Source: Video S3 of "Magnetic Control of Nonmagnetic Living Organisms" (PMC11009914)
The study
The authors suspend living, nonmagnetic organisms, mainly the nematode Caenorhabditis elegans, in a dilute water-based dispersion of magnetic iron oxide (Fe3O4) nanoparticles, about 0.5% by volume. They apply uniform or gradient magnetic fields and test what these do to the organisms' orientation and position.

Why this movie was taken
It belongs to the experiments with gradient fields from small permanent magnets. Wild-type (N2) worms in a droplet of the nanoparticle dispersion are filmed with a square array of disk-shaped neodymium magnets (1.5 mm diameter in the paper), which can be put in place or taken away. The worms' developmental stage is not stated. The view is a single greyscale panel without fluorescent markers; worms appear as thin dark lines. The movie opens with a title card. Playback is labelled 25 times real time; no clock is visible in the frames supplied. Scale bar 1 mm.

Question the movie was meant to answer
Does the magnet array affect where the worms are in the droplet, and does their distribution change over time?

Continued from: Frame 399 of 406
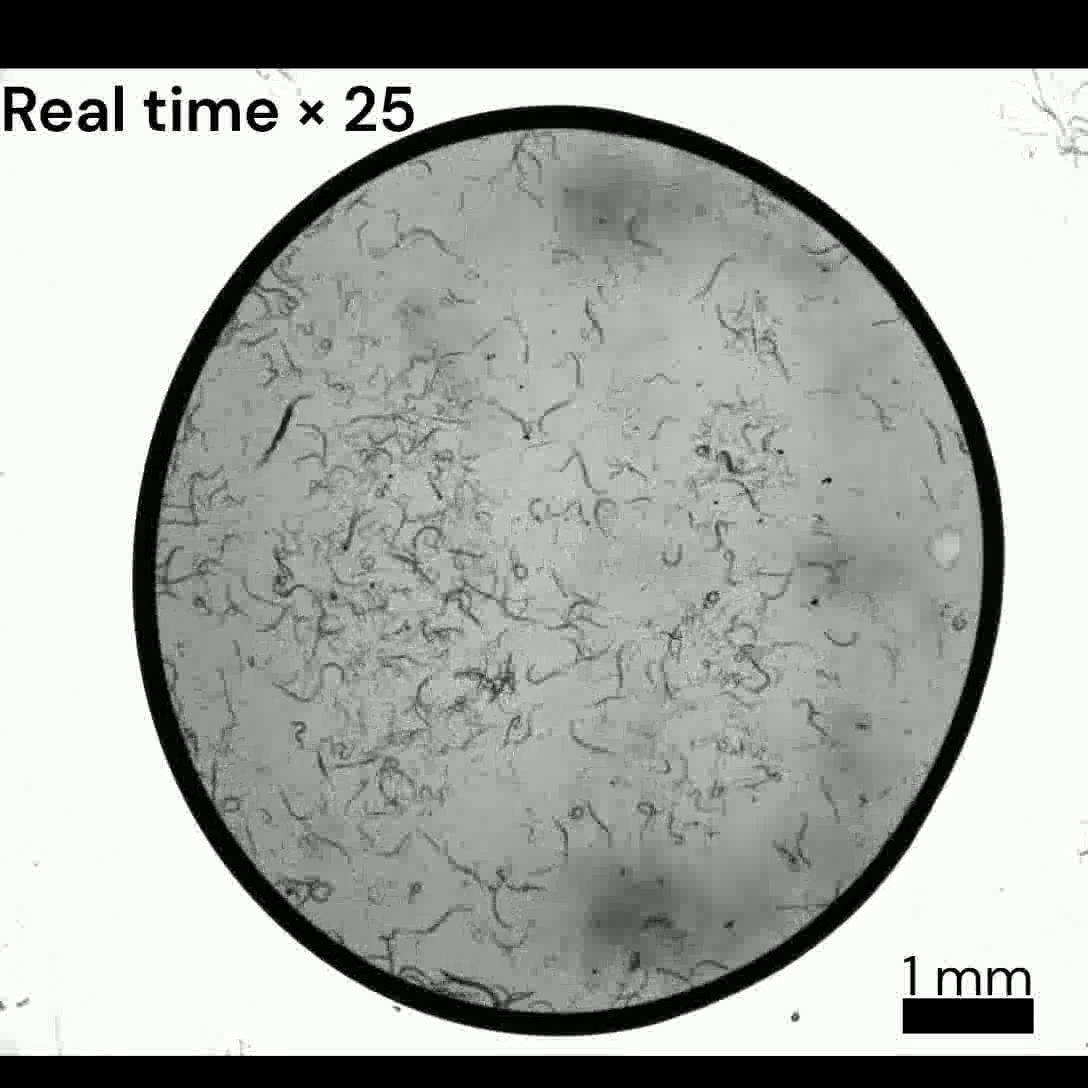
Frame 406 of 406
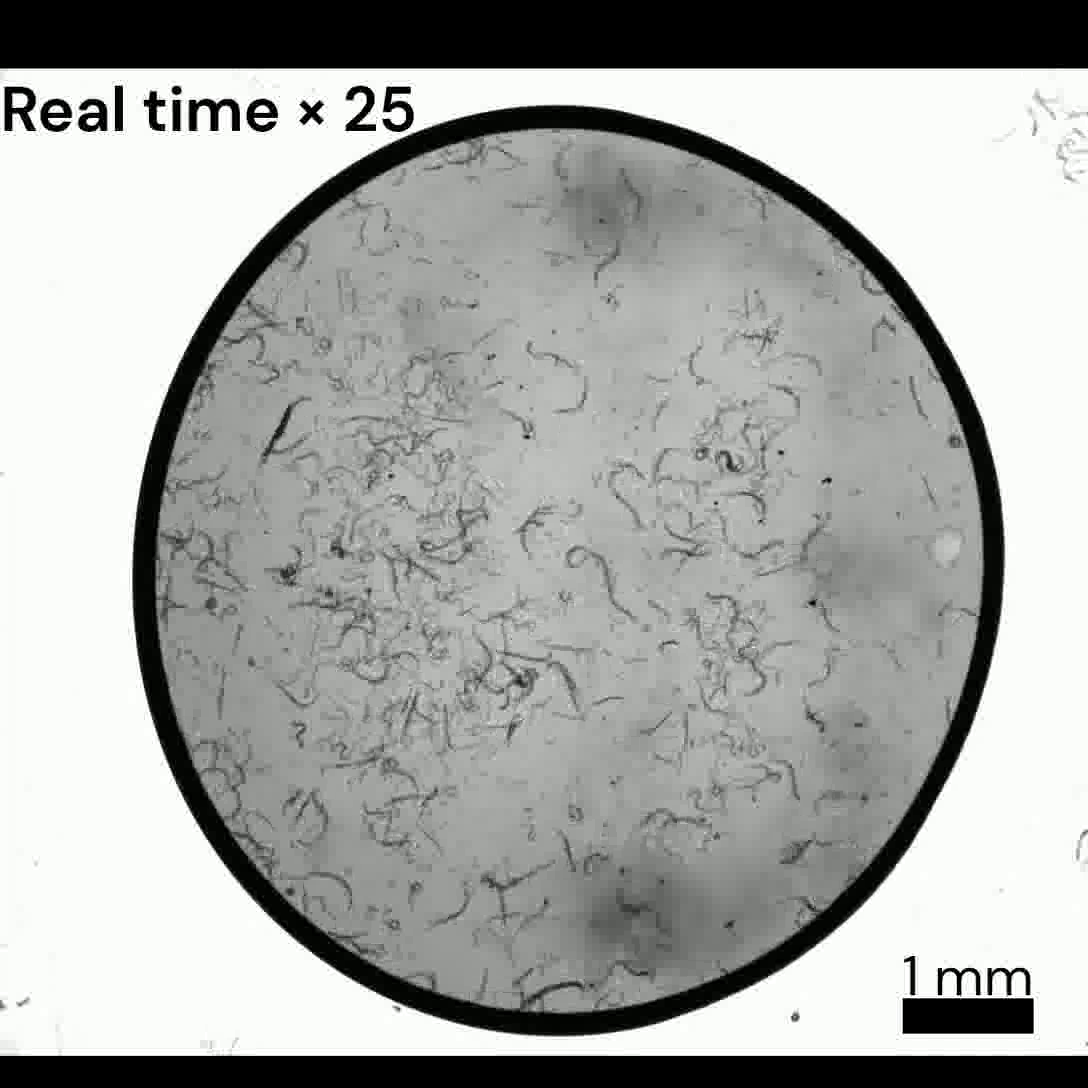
The worms are still exchanging places at the end, but the magnetic pattern has not gone. Over about 6–7 s (at 25–30 frames per second), the bridge across the lower cleared strip thins to a few worms, including a long S-shaped one. The crowd and the line of clusters therefore remain distinguishable, with the strip between them still at less than half its pre-magnet coverage: dispersal is partial.

Individuals change posture faster than groups move. The dark knot in the crowd barely moves while its bodies splay differently, and the thick worm opposite barely shifts. The second cluster still holds its coiled worm in almost the same shape, in contrast to its swimming neighbours, so slow or stuck bodies probably help that cluster to last. Repeated frames hide motion faster than one or two seconds.

Nanoparticle patches also persist. The whole sequence supports passive magnetic-hole sorting, opposed by swimming and outlasted by clusters of entangled or immobile worms, but without a nanoparticle-free control, this movie cannot exclude active avoidance.

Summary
C. elegans swims by bending its body with muscle, while the magnetised suspension should push its essentially nonmagnetic body toward weak field. Times assume 25–30 frames per second, or about 0.8–1 s of real time per frame; about half the frames are repeats, so nothing faster than one or two seconds can be read. Lengths use the scale bar, by which the 1.5 mm disks measure about 1.3 mm, so distances may be some 15% low. Before the magnets (frames 127 to about 140), the worms occupied nearly the whole droplet, already denser near the middle. As the array slid in (141–156), the crowd's densest part retreated roughly 0.4 mm within about 8–10 s; bulk movement of the droplet then brought the array over it (156–164). Worms began gathering in the gaps between disks within 7–9 s, and the crowd retreated about another 0.8 mm. By frames 216–234, four tangles and a sparse strip persisted while bodies kept bending, so the push redistributed the worms without visibly stopping their muscles. The array was withdrawn from about frame 237 and was gone by 239–243, and the tangles stayed. Self-propelled worms refilled the strip to about half its pre-magnet coverage in the first 12–14 s, then made no lasting gain over the next two minutes, although the crowd thinned and the tangles loosened.

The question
Yes: the worms' distribution changed with the array and partly reversed without it. They were widespread at frames 127–140, retreated from the arriving magnets at 143–156, were held in four gap tangles with a sparse strip ahead of the array at 216–234, and were still in those tangles at 237–243, when withdrawal showed that the disk footprints held few worms. The crowd's densest line was displaced about 1.7 mm in all and came back only about 0.25 mm by the end, while its peak density fell close to the pre-magnet level. A companion movie of a full 5 × 5 array also shows worms held in the gaps, so gathering there is not peculiar to this droplet. The movie answers clearly that position changes over time, but only partly why. It shows one droplet and one placement, without nanoparticle-free or dead-worm controls, so passive magnetic push is the favoured mechanism, but active avoidance and local flow are not excluded.

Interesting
Worm clusters outlasted the magnets, and many of their bodies were unusually still: outlines in the clusters persisted for ten seconds or more while crowd and strip worms turned over within a few seconds, and the second cluster's coiled, thicker worm hardly changed from frame 347 to 406. The trap's "memory" may therefore lie in sluggish, injured or stuck worms, in entanglement, or both. I am fairly sure of the stillness, though compression can exaggerate it for faint bodies, and unsure of the cause. Film at real time, vary worm density, and compare paralysed worms and a non-stick surface.

Thick worms behaved differently: one travelled millimetres at about 0.1 mm/s, while another flexed in place near the rim for most of the movie. This could reflect stage, health, or contact with the rim or substrate. The contrast is clear, though identities across frames are only probable. Stage the worms, track them individually and vary droplet depth.

Dark patches near former disk positions persisted to the end, fading only slightly, with worms overlying them. They are probably nanoparticles concentrated in strong field, opposite to where the worms went. The worms showed no obvious repulsion, but overlap in projection is weak evidence. Measure particle concentration and depth, then test worms' choice between particle-rich and particle-poor fluid without a field.

